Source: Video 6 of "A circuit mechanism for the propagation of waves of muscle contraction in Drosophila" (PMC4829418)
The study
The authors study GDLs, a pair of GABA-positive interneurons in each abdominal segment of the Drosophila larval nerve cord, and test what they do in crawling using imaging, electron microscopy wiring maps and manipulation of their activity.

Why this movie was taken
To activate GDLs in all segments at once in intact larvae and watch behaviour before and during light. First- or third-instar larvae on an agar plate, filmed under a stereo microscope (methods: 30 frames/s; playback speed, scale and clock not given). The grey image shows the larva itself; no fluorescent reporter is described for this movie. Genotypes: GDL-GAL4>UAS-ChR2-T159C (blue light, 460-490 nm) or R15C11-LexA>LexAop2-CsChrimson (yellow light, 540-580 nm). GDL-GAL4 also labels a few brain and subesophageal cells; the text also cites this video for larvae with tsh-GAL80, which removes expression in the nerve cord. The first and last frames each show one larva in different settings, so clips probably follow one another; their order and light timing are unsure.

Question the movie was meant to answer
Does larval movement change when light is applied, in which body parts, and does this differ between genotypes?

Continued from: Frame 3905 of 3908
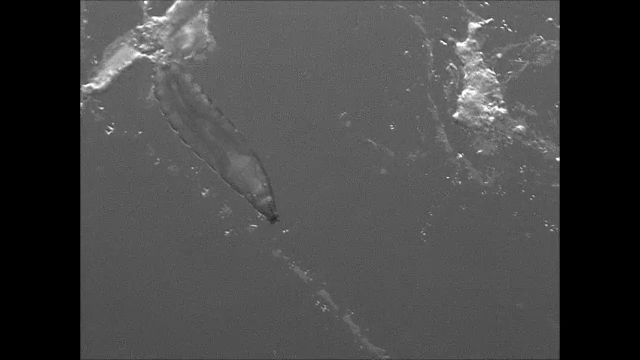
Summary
A larva crawls when its nerve cord passes contraction headward from segment to segment; GABA from the GDLs probably helps time that hand-over. The movie joins five larvae.

- A third-instar GDL>ChR2 larva without ATR, a control, crawled in the dark. Under blue light it head-cast and backed up stepwise by half a body length (265–561), crawled in the dark, then stalled again for about 270 frames and crept forward before that light ended (by 1041).
- The same genotype fed ATR crawled in the dark, then bent in place in two light periods (1241–1465, 1641–1891), with crawling back by 1633 and 1969.
- A tsh-GAL80 control drew in its head, backed slightly, turned, then crawled while still lit (2065–2257) and after light-off (by 2425).
- A first-instar ATR-fed GDL>ChR2 larva stalled twice (2425–3145), shortened by about 15% and reversing its bend quickly, and crawled between and afterwards.
- A CsChrimson larva turned, backed and ran forward by turns under yellow light (3445–3795), and crawled in the dark (3905).

Individual waves were never resolved, so failed hand-over is inferred from lost progress while the muscles could still bend the body.

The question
Partly answered. Light changes movement in every larva, including the ATR-minus control, so a halt with head casts is partly a native light response. In other work, light increases pausing and head swinging (PMC2711092) and blue light drives backing (PMC7605633). What sets the two ATR-fed GDL>ChR2 larvae apart is that stepping in either direction disappears, the trunk joins in frequent side-to-side bends, and sustained crawling returns only after light-off (1465, 1633, 1891, 1969, 2897, 3145). The tsh-GAL80 larva crawled under light (2257), which favours nerve-cord GDLs over head neurons. Limits remain: one larva per condition, ATR-fed light periods no longer than the ATR-minus larva's own stall, and no first-instar or yellow-light control. The caption of the study's Video 7 says that local GDL illumination halts a wave in the matching region, which supports the block independently.

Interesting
1. The ATR-minus larva backed up under light, while the ATR-fed third-instar larva stayed in place (316–449, 1241–1465). GDL activation may suppress the backward escape wave as well as the forward one. The difference is clear in these animals, but the ATR-minus larva did not back up in its second light period. Count forward and backward strides in many ATR-fed and ATR-minus larvae under identical light.

2. Bending survived when travel failed, and reversed more often with ATR: roughly once per 35 to 60 frames against once per 100 in the control. GDLs may block propagation while left-right commands pass; in other work, networks in thoracic and abdominal segments suffice for pauses and turns (PMC4446794). The rate difference rests on few animals. Image motor neuron calcium on both sides during GDL activation in isolated nerve cords.

3. The first-instar larva shortened within light and lengthened again within about 10 to 30 frames of light-off (2640–2647, 2990–3018). GDL activation may leave longitudinal muscles with excess tone, or the head withdrawal may explain it. The shortening is well measured, its cause is a guess. Measure segment lengths in ATR-fed and ATR-minus first instars with marked segment borders.

